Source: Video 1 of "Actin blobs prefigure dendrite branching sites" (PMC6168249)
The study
The authors image F-actin live in class IV dendritic arborization (da) sensory neurons of intact, living Drosophila melanogaster larvae. They ask how F-actin is distributed and behaves in dendritic shafts, how this relates to changes in dendrite shape, and which actin regulators are involved.

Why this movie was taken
It belongs to the basic description of F-actin in dendrites of control neurons, with no mutant or knockdown. Larvae imaged for this are generally early third instar (about 72 h after egg laying). Green is LifeAct, an F-actin probe expressed in class IV da neurons with ppk-GAL4; brighter green means more F-actin signal. The membrane marker used elsewhere in the study (CD4-tdTomato) is not visible in the frames shown. Single panel, rendered in Imaris, with a background grid. Scale bar 1 µm; grid squares are about the same size. The printed clock runs from 0:00:00 to 0:01:34, read as h:min:s (about 94 s). The frames do not mark which end of the dendrite points to the cell body.

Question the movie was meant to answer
How does the F-actin signal along a stretch of dendrite behave over about a minute and a half?

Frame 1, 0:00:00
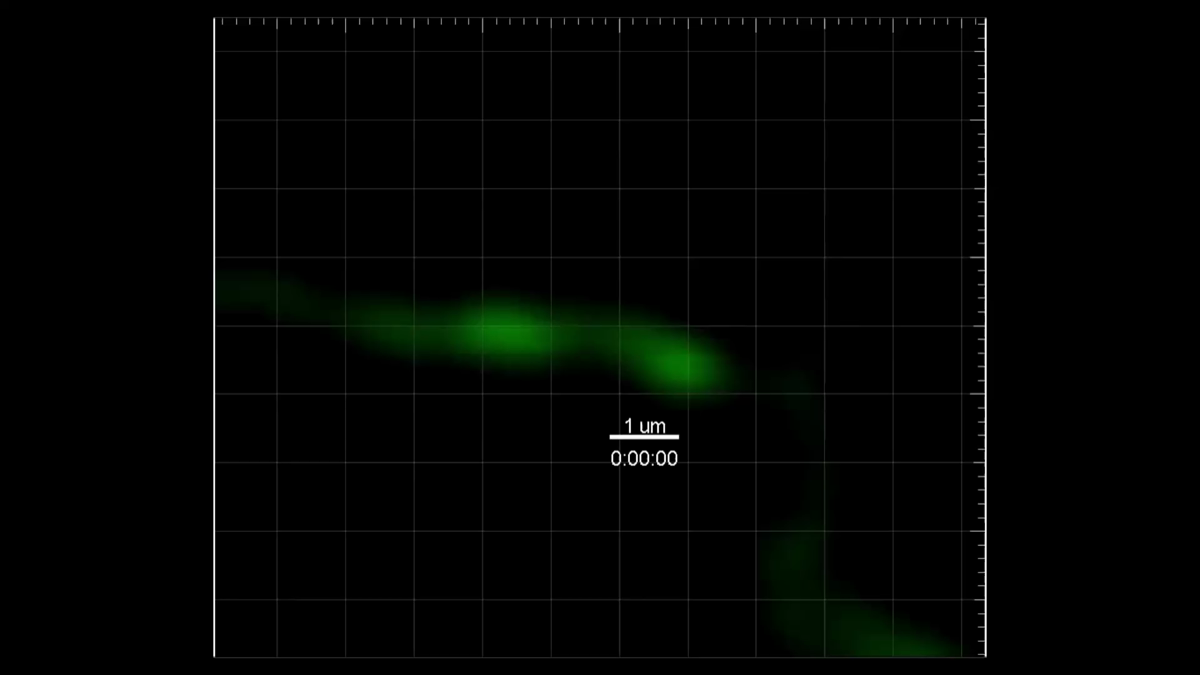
The class IV da neuron spreads a branched, sensory dendrite arbor beneath the larval epidermis, where it detects noxious stimuli. Its dendritic shafts contain microtubules that carry transport and support, and actin that cycles between monomers and filaments. From other work, nucleators such as Arp2/3 and formins build filaments while cofilin and related proteins sever them, so a local F-actin pool can be assembled, dismantled or moved within seconds to minutes. Such pools can shape the membrane, and in these neurons F-actin enrichment often accompanies new branches. LifeAct binds filaments reversibly, so here it reports how much F-actin each piece of dendrite holds, and the movie asks whether that distribution stays put.

At the start, the dendrite's F-actin is uneven. Two LifeAct-rich patches, each about 1 to 1.5 µm long and roughly 2.5 µm apart, are joined by a weaker stretch, whereas the neurite past the sharp bend is almost dark before moderate signal returns farther along. The neuron therefore probably concentrates filaments in discrete domains along the shaft. A locally thicker dendrite, or one dipping out of focus, could also alter brightness, and no membrane signal is visible to separate these. A single frame cannot show whether the patches are stable, turning over or travelling.

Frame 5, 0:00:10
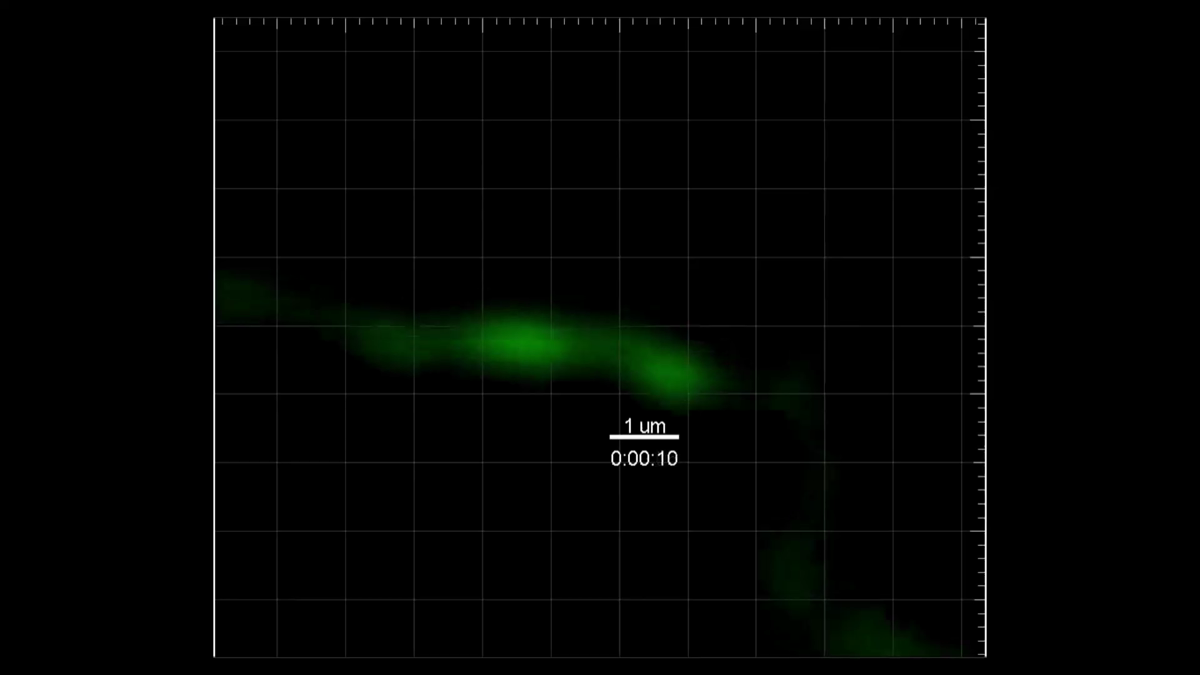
The dendrite keeps both F-actin-rich domains through the first 10 s, but the distance between them shrinks. Their LifeAct peaks close from about 2.5 to 2.2 µm, progressively rather than in one jump, as the domain farther from the bend advances toward its neighbour and the other edges back. Uniform sliding of the tissue would carry both the same way, so it explains the slight sideways shift they share but not this approach. The filament pools are probably being remodelled, with net assembly on the facing sides or loss on the outer sides; the stretch between them is slightly brighter. Actual transport of filaments, or local shortening of the dendrite as the larval body wall moves, would look much the same.

Past the bend, the already weak signal drops within about 3 s and stays lower. That could be filament loss, but a change in focus is equally likely. A shift of a few tenths of a micrometre does not yet establish sustained movement.

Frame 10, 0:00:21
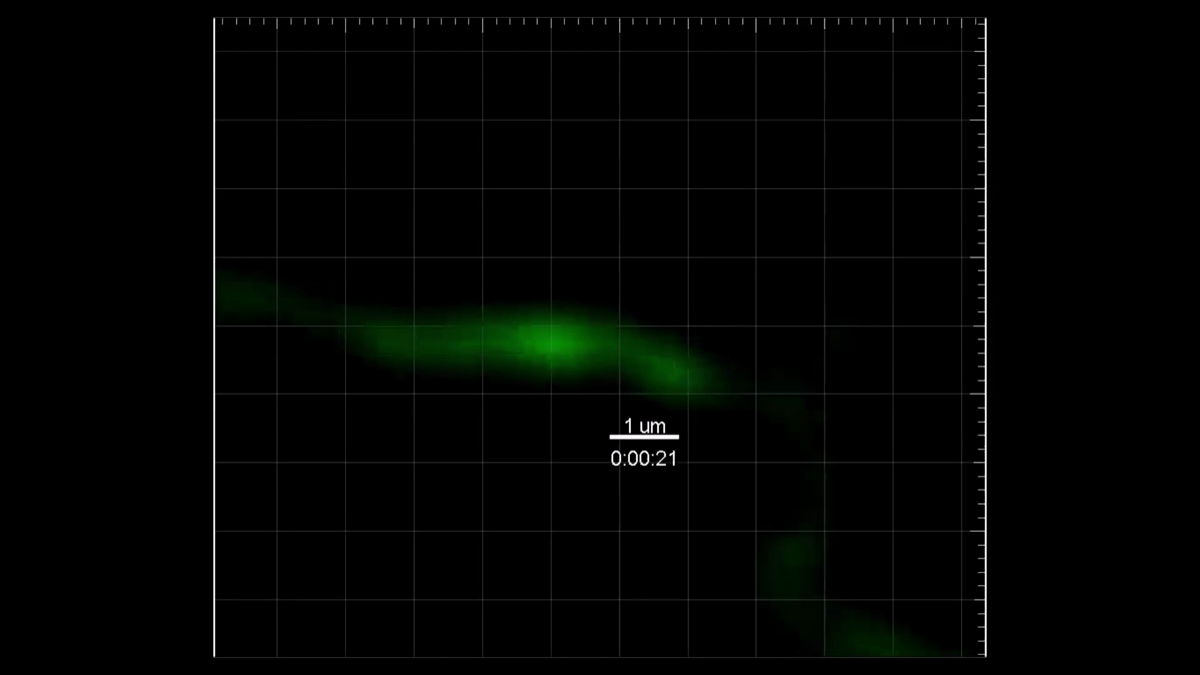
The larger F-actin domain keeps moving toward its neighbour while the dendrite around it stays put. Its LifeAct peak advances about 0.4 µm, with the largest step between 15 and 18 s, leaving the peaks roughly 1.8 µm apart. The smaller domain holds its position but dims by about a fifth, so the approach is now one-sided. With the bend and the faint flanking segments also nearly fixed, shortening of the dendrite or body-wall movement becomes a weaker explanation.

The domain's core becomes more compact, and its rear margin advances by about the same 0.4 µm as its peak. The shaft farther behind only flickers by roughly a tenth. The domain therefore travels as a unit and does not simply grow forward from a fixed rear. Balanced assembly at the leading side and loss behind could produce this, and so could filaments being carried along together; the shape does not favour either. The average pace, a little over 2 µm/min, is compatible with actin polymerization and slower than typical fast microtubule transport, but myosin-driven movement remains possible. The smaller domain's dimming may be filament loss or a focus change.

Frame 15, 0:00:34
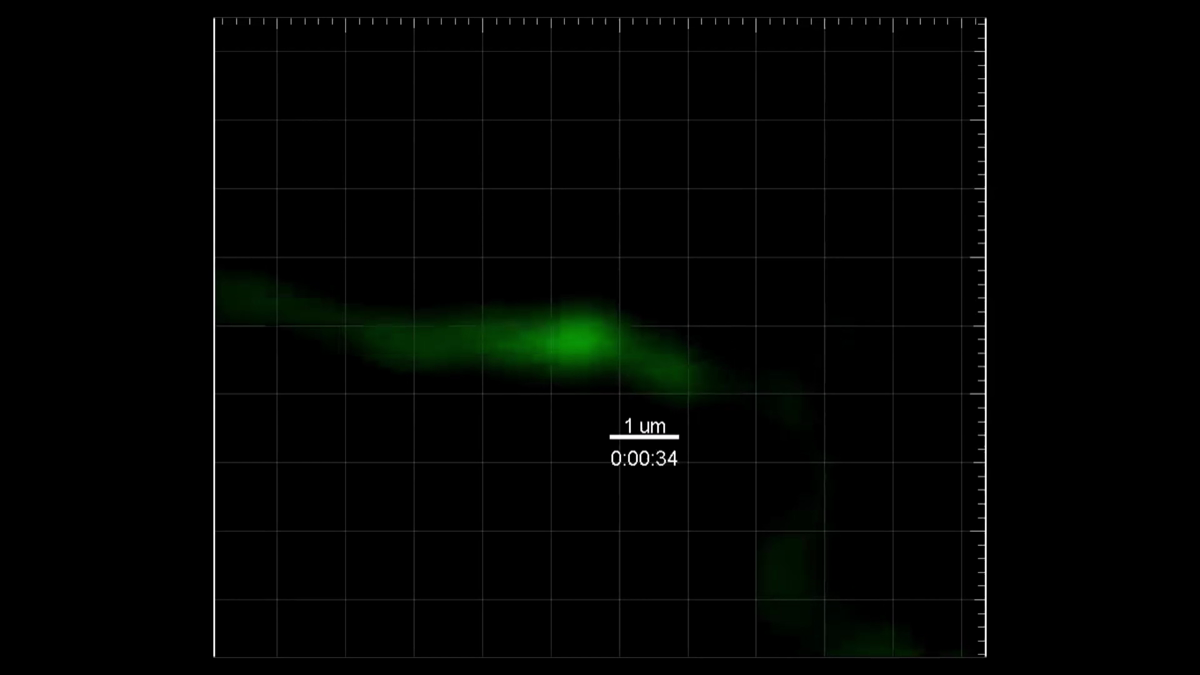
The large F-actin domain keeps travelling along the dendrite toward its neighbour. Its LifeAct peak advances another 0.3 to 0.4 µm in 13 s, a little under 2 µm/min, in steps spread over the interval. The peaks are now about 1.4 µm apart, little more than half the starting distance. The bend and flanking shaft stay nearly fixed, so the F-actin is shifting within the dendrite rather than being carried by body-wall movement.

From 28 s the domain has a dense, fairly abrupt front and a tapering tail, and the shaft just behind the domain dims as its rear margin moves on. This polarity suits net polymerization at the front with severing and disassembly behind, although myosin pulling filaments forward could also produce it. LifeAct cannot tell whether individual filaments move.

The smaller domain stays in place but flickers and ends fainter. Filament loss there is possible, perhaps even through competition for shared monomers or nucleators, but a focus change is not excluded.

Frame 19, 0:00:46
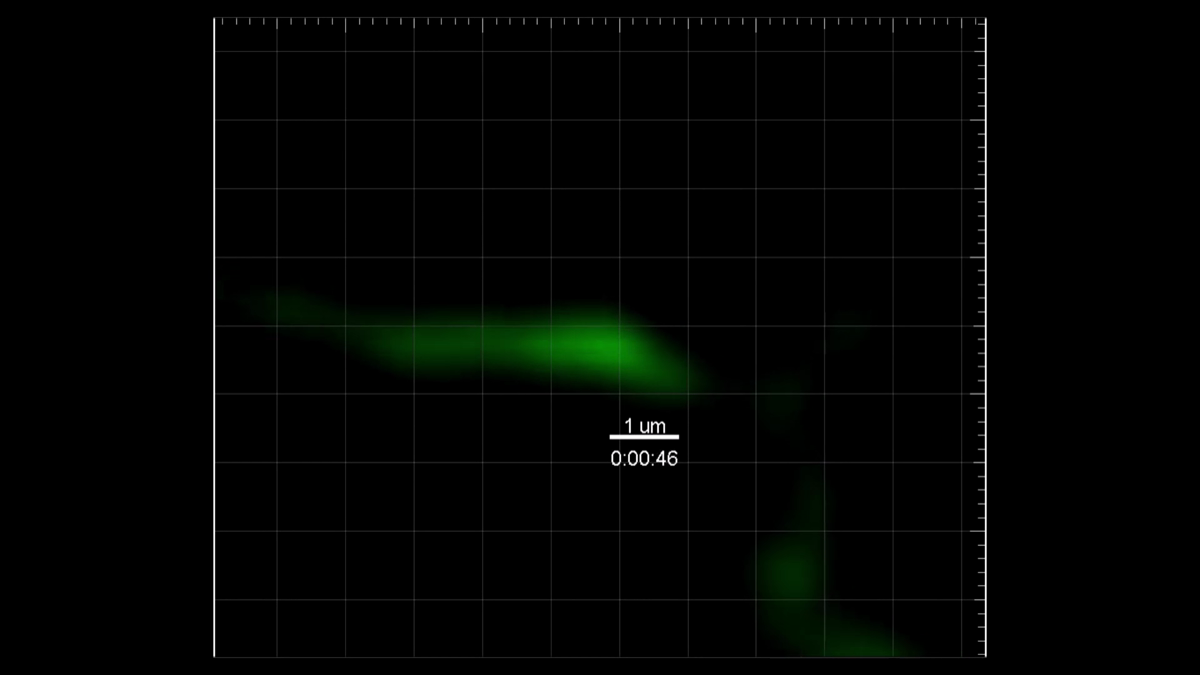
The large F-actin domain reaches and joins its smaller neighbour, so the dendrite now holds one continuous F-actin-rich zone. The domain pauses until about 37 s, then its LifeAct peak advances roughly 0.4 µm by 46 s, nearer 2.5 µm/min while moving. The dip between the domains fills first, and from 37 s the smaller one survives only as a sloping shoulder. At about 1.1 µm, the expected spacing should still be resolvable, so filaments have probably accumulated in the gap rather than two peaks simply blurring together.

The zone's far edge barely moves, so F-actin has filled the existing territory without pushing toward the bend. New assembly at the front would explain this, as would filaments carried forward. The smaller domain does not fade further as the large one arrives, which gives no support to the competition idea.

Far behind, a second, much weaker F-actin pool also starts to travel the same way. Its peak moves about 0.6 µm between 40 and 46 s, leaving the end of the imaged shaft almost empty. The thicker shaft ahead of it stays put, so this is movement within the dendrite rather than fading in place. Past the bend the signal only flickers, but a faint spot of F-actin off to one side, clear from 40 s, probably lies in a thin side branch.

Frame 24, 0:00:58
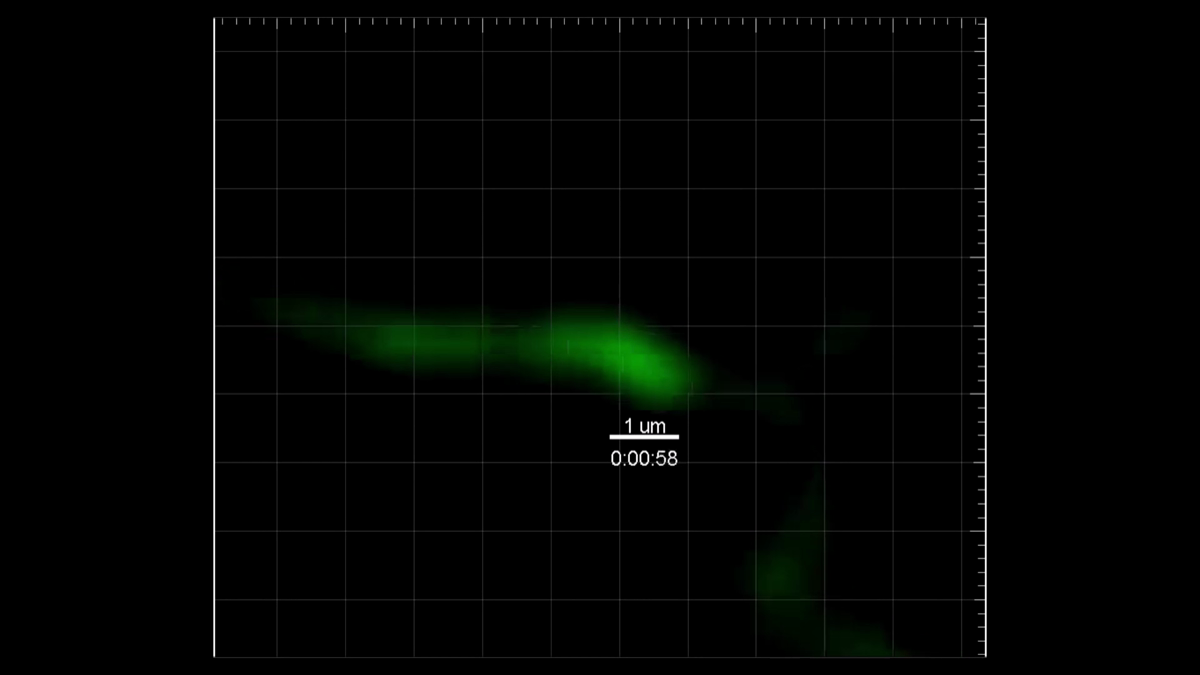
The F-actin domain travels on into the territory once held by its smaller neighbour and follows the dendrite's curve as it goes. Its LifeAct peak advances about 0.5 µm, averaging roughly 2.5 µm/min, with the clearest step after 55 s. What was the dim shoulder at 46 s now holds the densest part of the zone. The two pools have become one, rather than the smaller being displaced ahead.

The far edge still holds its position but becomes steeper, so filaments are accumulating up to a limit there, either by assembly or by being carried in. That limit could be a drop in nucleators or a narrower shaft. Only a faint thread of signal lies beyond it by 58 s, too weak to show that the domain has broken through.

Behind the domain, the shaft it has left dims, and by 58 s a gap separates it from a weaker F-actin stretch. Signal lost on this side is matched or exceeded by the gain in front, so the gap fits a domain moving off as well as local severing. The weak rear pool travels on, at nearly 5 µm/min up to 52 s, then blends into that stretch, which brightens by 58 s. Filaments arriving from behind may therefore be feeding a second domain.

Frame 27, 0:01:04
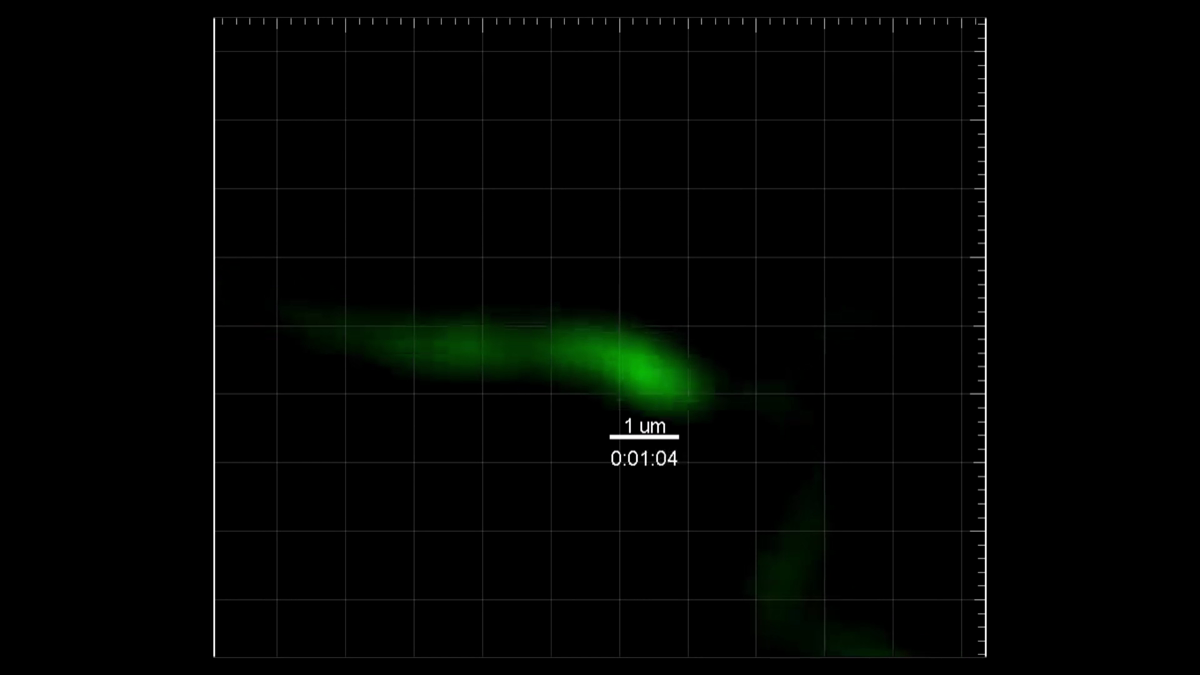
The main F-actin domain nearly pauses at the dendrite's curve while the weaker trailing pool behind it advances. The main LifeAct peak and leading edge shift only about 0.1 to 0.2 µm in 6 s, alongside a small sideways shift of the whole shaft. The domain has therefore not clearly broken past its earlier limit, although its core ends brighter, suggesting that filaments are still accumulating there.

The trailing pool starts as a broad plateau, and its densest part moves roughly 0.6 µm in the same direction. The gap ahead of it narrows and becomes a little shallower from 61 s. Since the main domain moves much less, tissue drift alone cannot explain this. The pool probably advances by assembly at its front and loss behind, as the signal at its rear recedes, though filament transport or a focus change could contribute. The gap now looks like a space between successive F-actin pools moving the same way.

The faint spot in the side branch past the curve dims, with no sign that the domain has spread there.

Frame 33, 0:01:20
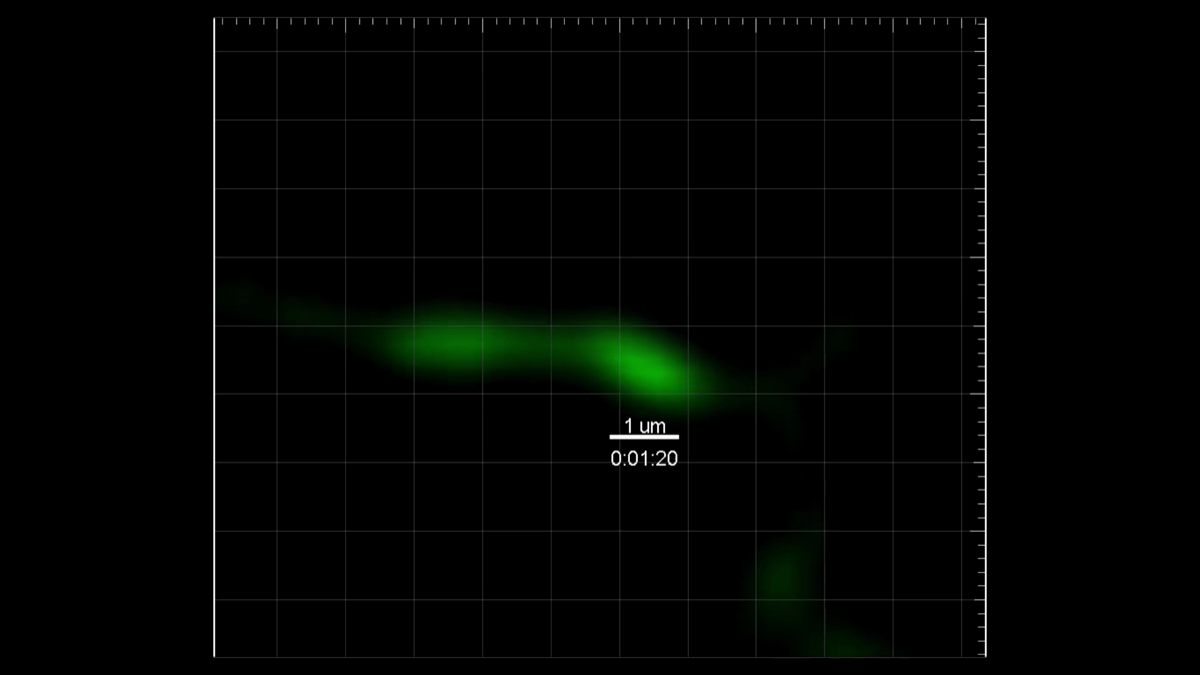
The leading F-actin domain stays parked at the dendrite's curve while the trailing pool stops catching up and builds where it is. The main LifeAct peak hardly moves, and the leading edge does not pass the position the smaller domain's edge held at the start. Its rear part fades, leaving a shorter domain, which suggests disassembly behind a filament-rich core that is still maintained.

The trailing pool becomes brighter and more compact, mostly after 1:13, but its peak wavers by 0.3 to 0.4 µm with no net advance. The peaks end about 2.8 µm apart with a dim neck between them, so the advance seen at 1:04 was brief. The shaft around the pool gains about a third in total LifeAct signal with no matching loss on either side. This favours local net assembly over continued transport, though thickening of the shaft or a focus change could contribute. The pool sits about 0.7 µm behind where the large domain began, so it need not mark the same site.

Past the curve, a very faint fork shows by 1:17. Its side arm reaches the spot where F-actin was already visible from 0:40, so it is probably an existing thin branch rather than a new one.

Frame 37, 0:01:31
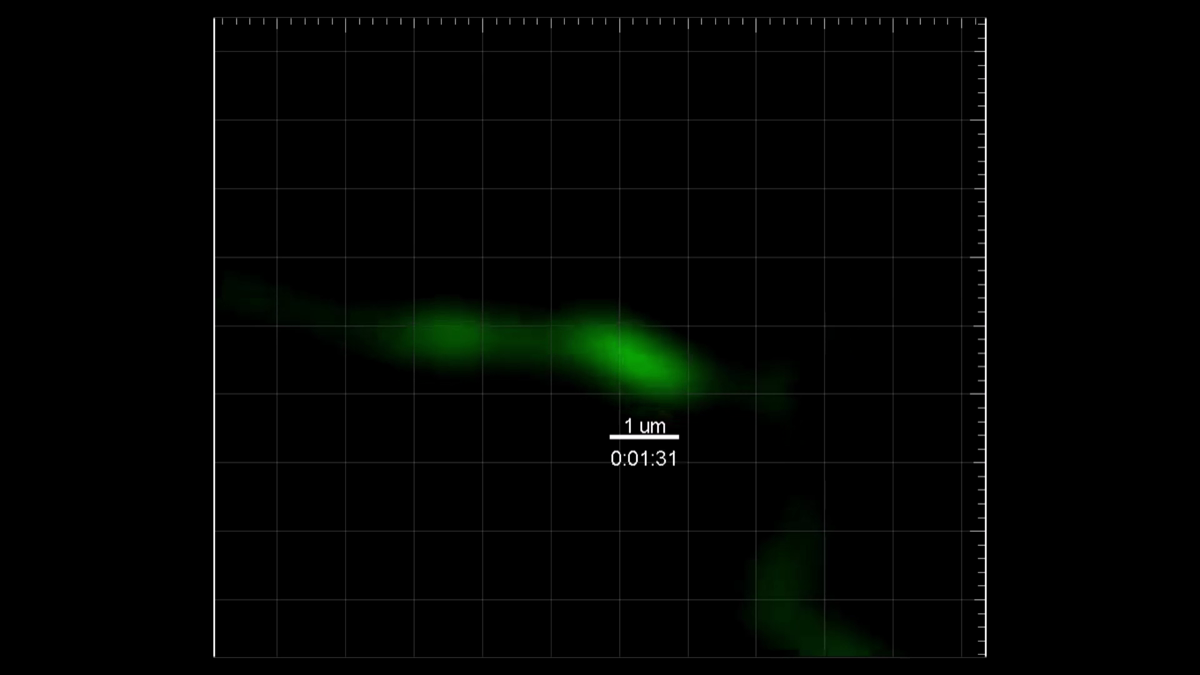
The dendrite keeps its leading F-actin domain at the curve, while the trailing pool loses filaments without advancing. The trailing pool dims mainly between 1:20 and 1:25 and regains only a little, so the build-up seen at 1:20 was short-lived. The leading domain stays about as bright, which argues against bleaching or a focus change across the whole shaft, though a local tilt remains possible. Severing and disassembly have probably overtaken assembly in the trailing pool.

Around 1:25 the trailing pool blends into the neck, but the dip returns by 1:28, so no lasting bridge forms. The leading domain's dense core ends slightly longer toward the rear, partly reversing its earlier shortening. Its peak and both margins also sit 0.1 to 0.2 µm back. The neurite past the bend does not shift with them, so the domain may have slipped back slightly, though so small a change could be flicker. The leading domain is therefore essentially stationary but probably still turning over.

Past the curve, the side arm of the faint fork fades to a spot and then from view. It has come and went before, so this is probably weak F-actin flickering in an existing branch.

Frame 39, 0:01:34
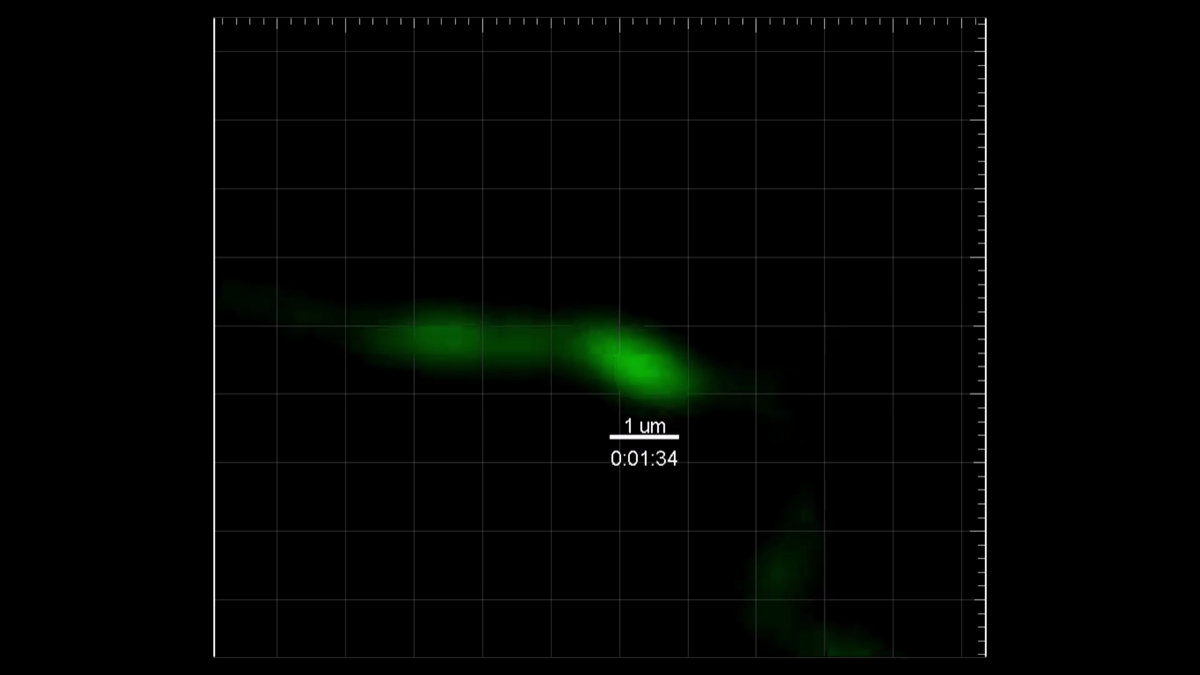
The dendrite ends the movie with its leading F-actin domain still held at the curve and the trailing pool still behind it. Over these last 3 s the leading domain's core becomes slightly brighter and more compact with almost no shift in its peak, and the neck fills in a little. The trailing pool brightens slightly but does not advance. Changes this small, seen in one frame, are within the earlier flicker, so they fit continued turnover but do not show a new merger or restart of movement.

Over the whole movie, the large F-actin domain travelled nearly 2 µm in the first minute, absorbed its neighbour's territory, then stalled, while the shaft stayed nearly fixed. A much weaker pool followed the same way behind it and probably fed the trailing domain. F-actin in this stretch is therefore mobile and intermittently remodelled. In other recordings from class IV neurons, actin patches move in either direction at about 1 µm/min, and loss of the severing protein Twinstar makes them more static (PMC8534399). That makes assembly and severing a likely mechanism here, but LifeAct alone cannot exclude filament transport, and without the membrane signal any link to dendrite shape is untested.

